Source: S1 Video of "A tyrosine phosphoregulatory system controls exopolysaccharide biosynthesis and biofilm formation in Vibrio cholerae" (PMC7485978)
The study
The authors examine VpsO and VpsU, encoded in the vps gene clusters for the matrix polysaccharide VPS and resembling a bacterial tyrosine kinase and a tyrosine phosphatase, using biochemistry, crystal structures, mutants and flow-cell biofilms.

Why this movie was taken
It goes with the flow-cell biofilm and cell-shape experiments on the strain lacking vpsO (ΔvpsO, made in the rugose variant of an O1 El Tor isolate). One panel, an overlay of two stains: green, live cells (SYTO 9); red, dead cells (propidium iodide). In the live/dead method described, unlabelled cells grew under flow for 5 h, then the chamber was disconnected, washed, stained for 15 min in artificial seawater and imaged by confocal microscope at 40x; that this movie used exactly this procedure is presumed. One image every 3 s over 60 s (20 frames), played at 3 frames per second. Scale bar 20 µm; no printed clock.

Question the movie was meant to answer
What are the shape, live/dead staining and position of ΔvpsO cells on the surface, and does any of this change over about a minute?

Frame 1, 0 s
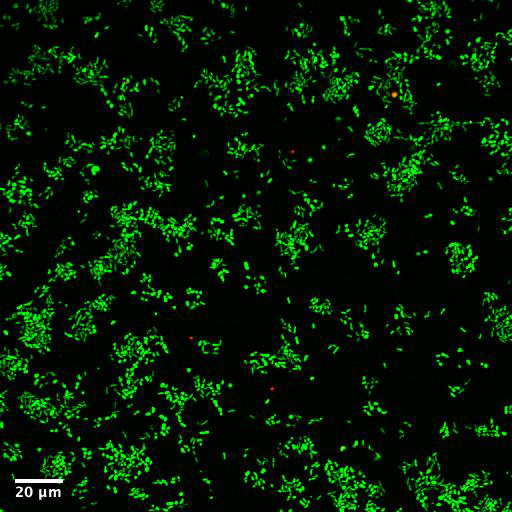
These Vibrio cholerae cells are early colonisers of a glass surface. Normally, cells attach using pili and the flagellum, and high c-di-GMP switches on the vps genes. Secreted VPS, together with matrix proteins such as RbmA, RbmC and Bap1, then binds daughter cells into tight, tall clusters. VpsO resembles the tyrosine kinases that help control polysaccharide polymerisation and export in other bacteria, such as Wzc (PMC11986026), and VpsU resembles the phosphatase that would oppose it. The rugose parent overproduces VPS, so removing vpsO tests whether cells can still settle, stay healthy and hold position without this component.

The ΔvpsO cells clearly can colonise the surface: they lie as single cells and in loose patches roughly 10–25 µm across, some merging into groups of 30–45 µm, with gaps between many neighbours. Such patches probably arise from division near a founder, perhaps with new arrivals. Most cells are short rods about 2 µm long and 1 µm wide. A minority look round, and the isolated ones average about 1.5 µm across, wider than a rod standing on end should be, so some are probably plump or rounded, though brightness and focus can widen a profile. One bright globular body, about 3 µm across, is clearly no ordinary rod. Nearly all cells carry SYTO 9 alone, so their membranes exclude propidium iodide; three spots are clearly propidium iodide-positive, one rounded body has strong mixed signal and a much smaller, weaker mixed spot lies in another patch. Loss of VpsO therefore has not caused widespread membrane failure. Whether cells are firmly held or merely resting requires the following frames.

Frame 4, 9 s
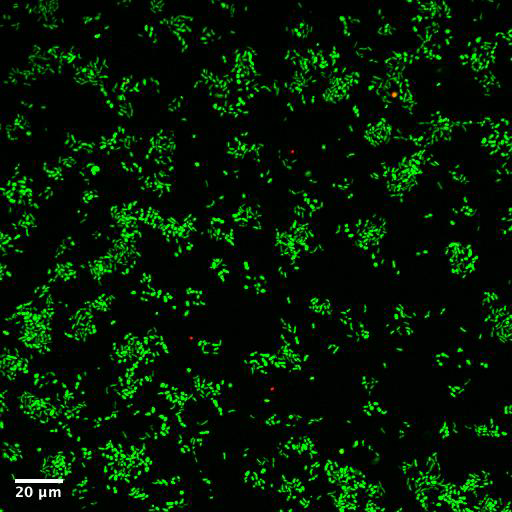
Two populations of ΔvpsO cells now separate: a large attached majority and some 20–25 unbound or barely tethered cells, only a per cent or two of the field. Nearly every rod in the patches keeps its place and orientation over 9 s, as do many isolated cells, so cells can stay put for seconds without VpsO. Pili or other adhesins probably hold them, though residual matrix cannot be excluded.

One cell leaves a patch: at 0 s it overlies the lower edge of a small group, by 3 s it is at the group's margin, and by 9 s it lies about 2–3 µm clear, while its neighbours do not move. It was therefore resting there or only weakly held. In the gaps, a blurred cell sharpens and shifts about 5 µm, as though nearing the focal plane at the surface; a plump round cell near a propidium iodide-positive one moves a similar distance while fading; and a third disappears from focus. Steps of a few micrometres are compatible with Brownian drift, and far slower than typical Vibrio swimming, but weak residual flow could contribute.

An isolated rod beside another propidium iodide-positive cell does something different: it turns by roughly 25–45° at every 3 s step while its centre stays within about 1 µm, so it is probably tethered rather than flat on the glass.

That propidium iodide-positive cell jitters by about 0.5 µm and the others stay still; none is added, so no new membrane failure is evident.

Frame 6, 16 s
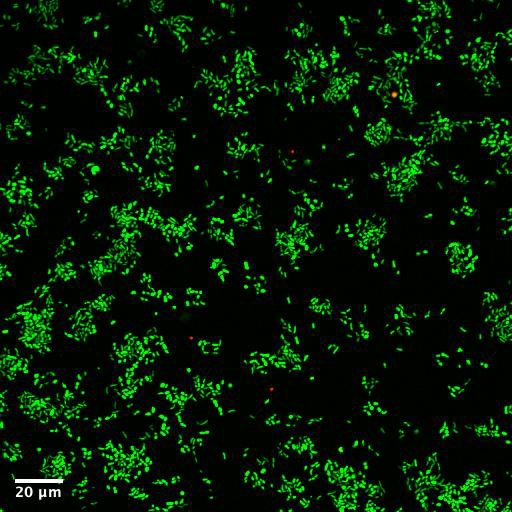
A few ΔvpsO cells continue to move through the fluid just above the glass, while the attached majority keeps its position and orientation. One cell in a gap below a small patch goes from a crisp profile to a faint haze within about 7 s, shifting only 1–2 µm sideways. It has therefore probably moved away from the focal plane, leaving the surface region. Another cell, near a propidium iodide-positive cell, travels about 4 µm and sharpens, then slows and blurs again, so coming into focus did not lead to stable attachment. A third, compact cell shifts about 3 µm and then partly returns.

These different directions, and the reversal, weaken the case for residual flow and favour Brownian motion. A loose tether could also explain the reversal, though not the loss from focus. Near-surface cells thus come and go without disturbing the patches.

The same few cells carry propidium iodide, so no new membrane failure is visible.

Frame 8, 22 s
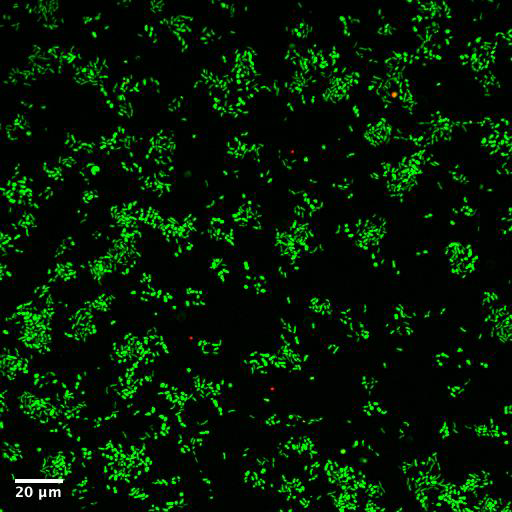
The attached ΔvpsO cells still hold position and orientation, while cells at the surface trade places with the fluid in both directions. The cell beside a propidium iodide-positive neighbour sharpens again and is displaced by only about 1 µm over 6 s. That qualifies my last note: its earlier blurring was not a final departure. It may be making weak, reversible contact, or simply fluctuating in height; 6 s is too short to call it attached.

Another compact cell in a gap does the opposite. It drifts steadily for about 4–5 µm and ends as a haze, so it was not firmly anchored and has probably lifted out of the focal plane. Two other diffuse profiles come into view beside patches, probably cells descending partway into focus. Such mixed behaviour fits Brownian motion near the glass, though swimming in some cells cannot be excluded.

Neither arrivals nor departures loosen the patches, and propidium iodide marks the same few cells, with no new membrane failure.

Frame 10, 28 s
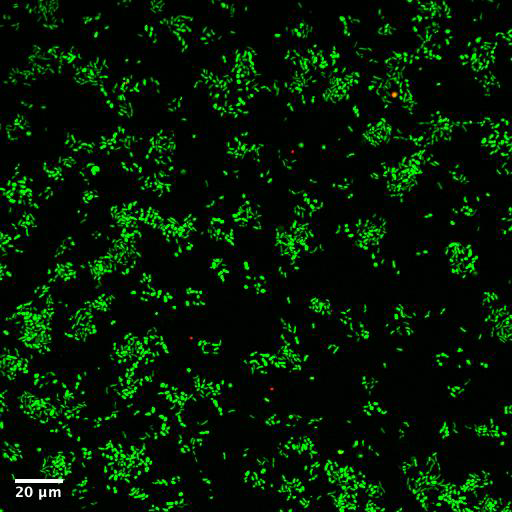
Mobile ΔvpsO cells keep sampling the surface without settling, while the patches still hold their cells in place and orientation. The cell beside a propidium iodide-positive neighbour now travels about 3 µm in each 3 s step, in much the same direction, and softens in focus. It is therefore not stably attached, and the weak contact I suggested at 22 s, if real, was brief.

Two hazy cells, one in a gap and one near a lower patch, sharpen while shifting about 2 µm, so they have probably drifted down into focus. A third, apparently the same cell throughout, moves several micrometres and sharpens. Elsewhere a round profile shifts about 1 µm and becomes more elongated, supporting the idea that some "round" cells are tilted rods.

The differing paths still fit mainly Brownian motion, though the one steady track leaves slow swimming or local drift possible. The propidium iodide-positive cells are otherwise unchanged; a faint single-frame speck is not evidence of a new death.

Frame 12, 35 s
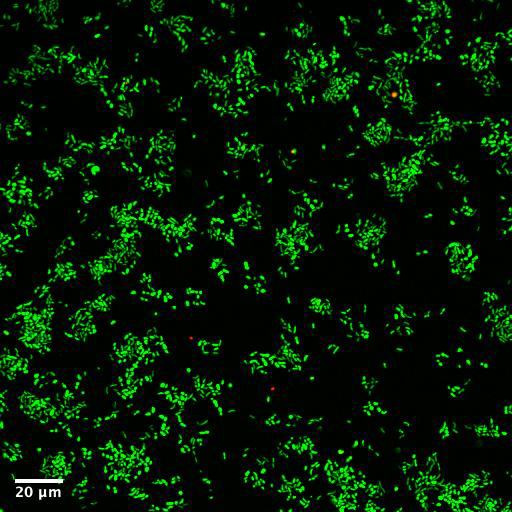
A mobile ΔvpsO cell now meets a membrane-compromised one: the round SYTO 9 cell followed near a propidium iodide-positive neighbour turns back toward it, moves about 4 µm in 7 s and ends over it. The combined signal there is overlap of two cells, not a cell caught dying. The turn weakens my suggestion of steady swimming at 28 s, although a swimmer can also turn. Its sideways course, however, continues as before, so a slight drift added to Brownian wandering remains possible.

Other loose cells keep exchanging with the fluid. A cell in a gap blurs while shifting about 3 µm and is left as a faint haze; another hazy one fades almost completely. Another sharpens at the edge of a compact patch, but one brief approach does not show that it has joined.

The patches themselves stay in place. The tethered rod seen turning in the first seconds is turning still: it swings by some 60° over the interval, most of it in the last 3 s, and its centre shifts by about 0.7 µm. That shift accompanies the turn, as expected if it swivels about a point away from its middle. Its propidium iodide-positive neighbour moves about 0.5 µm, no more than its usual jitter. No new membrane failure is evident.

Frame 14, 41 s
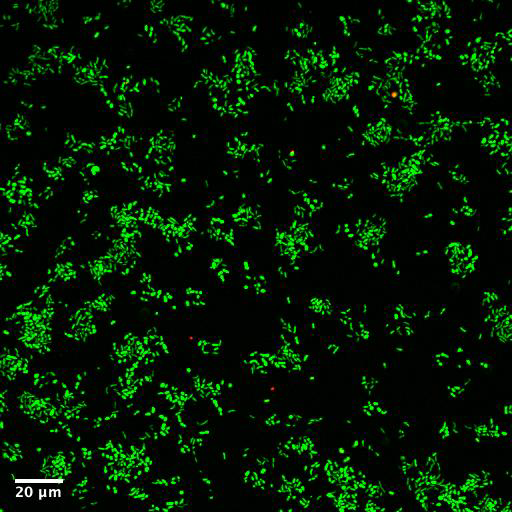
Two mobile ΔvpsO cells linger near other bacteria without joining a patch. The round SYTO 9 cell that met its propidium iodide-positive neighbour now lies against it, only partly overlapping, which supports the reading that the mixed signal at 35 s came from two cells. It moves about 1–2 µm, then partly back, so it may be weakly caught there; 6 s cannot separate that from chance.

The tethered rod near another propidium iodide-positive cell, which has been turning since the first frames, now swings by about 80° within 3 s. Its centre moves about 0.9 µm in the same step. A contact toward one pole would do this, with the rest of the cell sweeping around it; free rotation near the glass is less likely after 41 s in one place. The neighbour does not follow, so the two are probably held separately.

Exchange with the fluid continues: one hazy cell shifts about 4 µm, then sharpens as it probably descends, while another blurs over a similar distance. A defocused cell at a compact patch's edge is probably the one now about 5 µm away. The patches hold, with no new propidium iodide entry evident.

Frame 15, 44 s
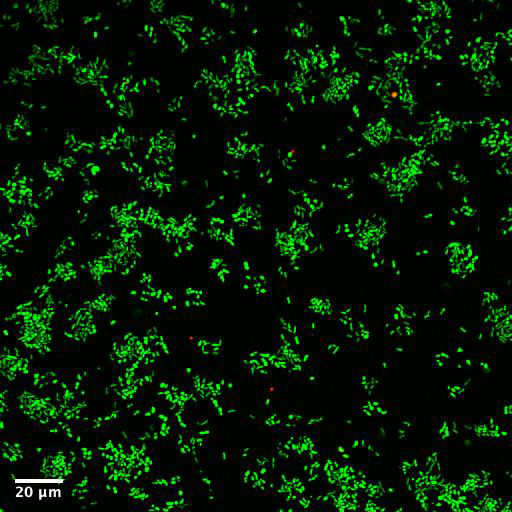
The loosely held ΔvpsO rod near a propidium iodide-positive cell swings again, by about 55° in 3 s. Through all its turns so far, one point roughly 0.6 µm from the middle of the cell, toward one end, has stayed fixed to within about 0.2 µm while the rest of the 2 µm body sweeps round it. That makes free rotation unlikely and fits a single small anchor near, but not exactly at, a pole. Its molecules are not visible. In other work, MSHA pili are spread evenly along V. cholerae cells (PMC8282333), so one pilus could give such an anchor; the polar flagellum is another guess. The propidium iodide-positive neighbour shifts only about 0.5 µm.

The SYTO 9 cell that had overlapped another propidium iodide-positive cell now sits about 1 µm farther off, so any hold there is weak.

Around them, exchange with the fluid continues. Two hazy cells in separate gaps each drift about 3 µm in roughly the same direction, which could be chance or slight local flow. Defocused cells appear near a lower patch and beside a surface cell, while another cell blurs almost in place, probably lifting. Patches hold, and no new propidium iodide entry is clear.

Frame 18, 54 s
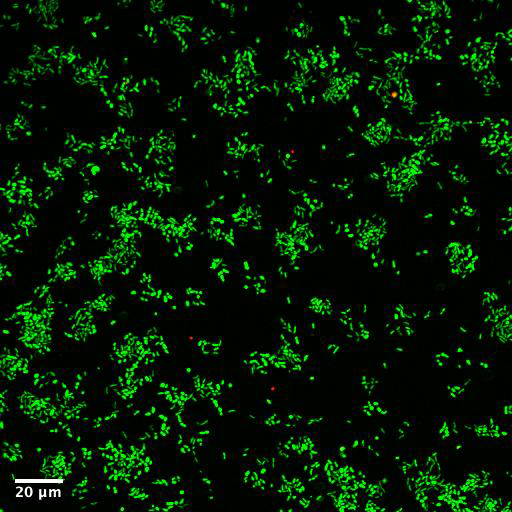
Mobile ΔvpsO cells visit the surface and leave again within seconds. In a gap, one hazy cell sharpens after shifting about 2 µm, holds nearly the same position for another 3 s while blurring, then is almost gone, so it probably descended and lifted without a lasting bond. Another crosses about 4 µm to an attached rod, blurs over it and disappears, while the rod stays unmoved.

Several loose cells that can be matched, less certainly where hazy, end 2–5 µm away on the same side. This strengthens the slight drift suggested at 44 s, perhaps residual flow added to Brownian motion, though the sample is small.

The round SYTO 9 cell that had overlapped a propidium iodide-positive neighbour jitters within about 2 µm of its 44 s position and stays in focus. A loose hold would explain this, but three short steps are also within the range of free diffusion. The tethered rod makes its largest move so far: between 47 and 51 s its body passes to the opposite side of its anchor, carrying its centre about 1 µm, while the anchor point itself stays put. The contact therefore lets the cell swing widely without coming loose.

Patches hold without VpsO over this interval, and the same few cells carry propidium iodide.

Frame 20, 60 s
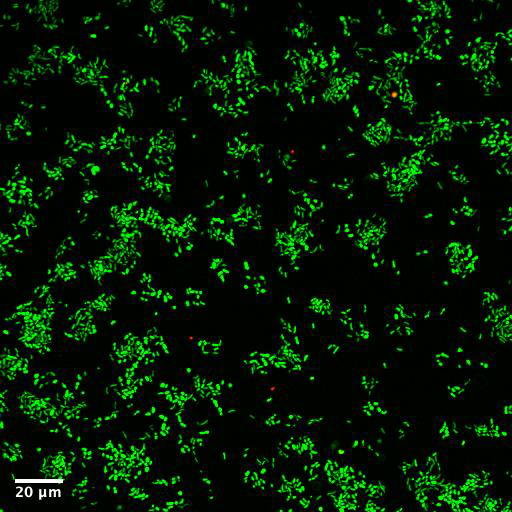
The loosely held ΔvpsO cells keep changing while attached ones stay put. The round SYTO 9 cell lingering near a propidium iodide-positive neighbour is still there: at 57 s it has moved about 1.5 µm and lies over the small attached rods next to that neighbour, and by 60 s it has blurred about 1 µm away, probably lifting slightly. It ends about 3 µm from the propidium iodide-positive cell, so it did not stick to it, although it has not left the area. In another gap, a hazy cell shifts about 2–3 µm, then sharpens without moving sideways, probably reaching the surface; one 3 s step cannot prove attachment. A loose cell beside a compact bright one circles away and blurs.

These last paths differ, but 6 s is too short to test the drift suggested at 54 s. Over the minute, nearly all of the widest-ranging loose cells end displaced toward the same side, by about 0.2 µm/s on average, while the attached cells do not shift. Weak flow or convection added to Brownian motion therefore fits better than swimming, which would carry cells in unrelated directions. The tethered rod swings by about 70° around its anchor, and its propidium iodide-positive neighbour only jitters. A dead cell cannot swim, so thermal or fluid motion is enough for it, and probably for the rod.

Over the minute, most cells remain short, membrane-intact and fixed in place without VpsO. Without the parent strain, this cannot show how much VpsO strengthens adhesion or three-dimensional growth.

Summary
In *V. cholerae*, pili and the flagellum normally start attachment, and secreted VPS with matrix proteins then binds daughter cells into tight clusters. Here ΔvpsO cells have colonised glass as singles and patches, probably built by local division near founders, so VpsO is not essential for early attachment. From 0 to 60 s, nearly all patch cells and many isolated rods hold position and orientation. Some 20–30 loose cells per frame, a per cent or two of the field, wander near the surface and pass in and out of focus; one leaves the edge of a small patch (0–9 s). Their 3 s steps match Brownian motion of micrometre-sized bodies (roughly 0.3 µm²/s), plus a weak shared drift of about 0.2 µm/s, probably residual flow or convection; swimming is not needed, though not excluded. One plump round cell, seen throughout, overlaps a propidium iodide-positive neighbour at 35 s, separates and is still about 3 µm from it at 60 s, so contact brought no lasting bond. A rod swings about a fixed off-centre point throughout. Nearly all cells exclude propidium iodide, and no new membrane failure is evident.

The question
Partly answered. ΔvpsO cells are mostly short rods about 2 µm long and 1 µm wide. Round profiles include tilted or defocused rods, but isolated ones average about 1.5 µm across, and the wandering round cell never looks like a slender rod, so a minority are probably plump or rounded. Nearly all carry SYTO 9 alone. Three spots are clearly propidium iodide-positive, one rounded body is strongly mixed and one tiny spot weakly mixed, from 0 to 60 s. The combined signal at 35 s was overlap of two cells, separated by about 47 s. Most cells stay put; only loose cells move, tilt or leave. One optical plane, one minute and no rugose parent mean that the movie cannot show whether losing VpsO alters shape, survival, adhesion strength or biofilm height.

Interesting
1. A rod near a propidium iodide-positive cell turns from the first frames to 60 s, often by 30–80° in 3 s, about a point roughly 0.6 µm from its centre that stays within about 0.2 µm. It crosses to the other side of this anchor at 47–51 s. Pivoting near one pole is fairly certain, the molecule unknown; a single pilus, the flagellum or residual matrix are guesses. Faster imaging with labelled pili and flagella, plus pilus mutants, would test this.

2. Some bodies are rounder and wider than the rods: a mixed-stain one about 2 µm across in the open centre of a patch, a bright SYTO 9 globule of about 3 µm and the plump wanderer. In other bacteria, blocked polysaccharide assembly can tie up undecaprenyl phosphate, a lipid carrier also needed for cell wall precursors (PMC12826051). Losing VpsO might do this and weaken the wall, but that is a guess; stacked cells or defocus could also explain these bodies. Z-stacks, a membrane or wall dye, the parent, and a ΔvpsO strain also unable to start VPS synthesis would test it.

3. Some patches are compact while others are loose, with open centres or wide gaps. Residual matrix, founder age or different adhesion could cause this. The difference is clear, its cause a guess. Lineage tracking from founders, with VPS and RbmA staining and a parent control, would test it.

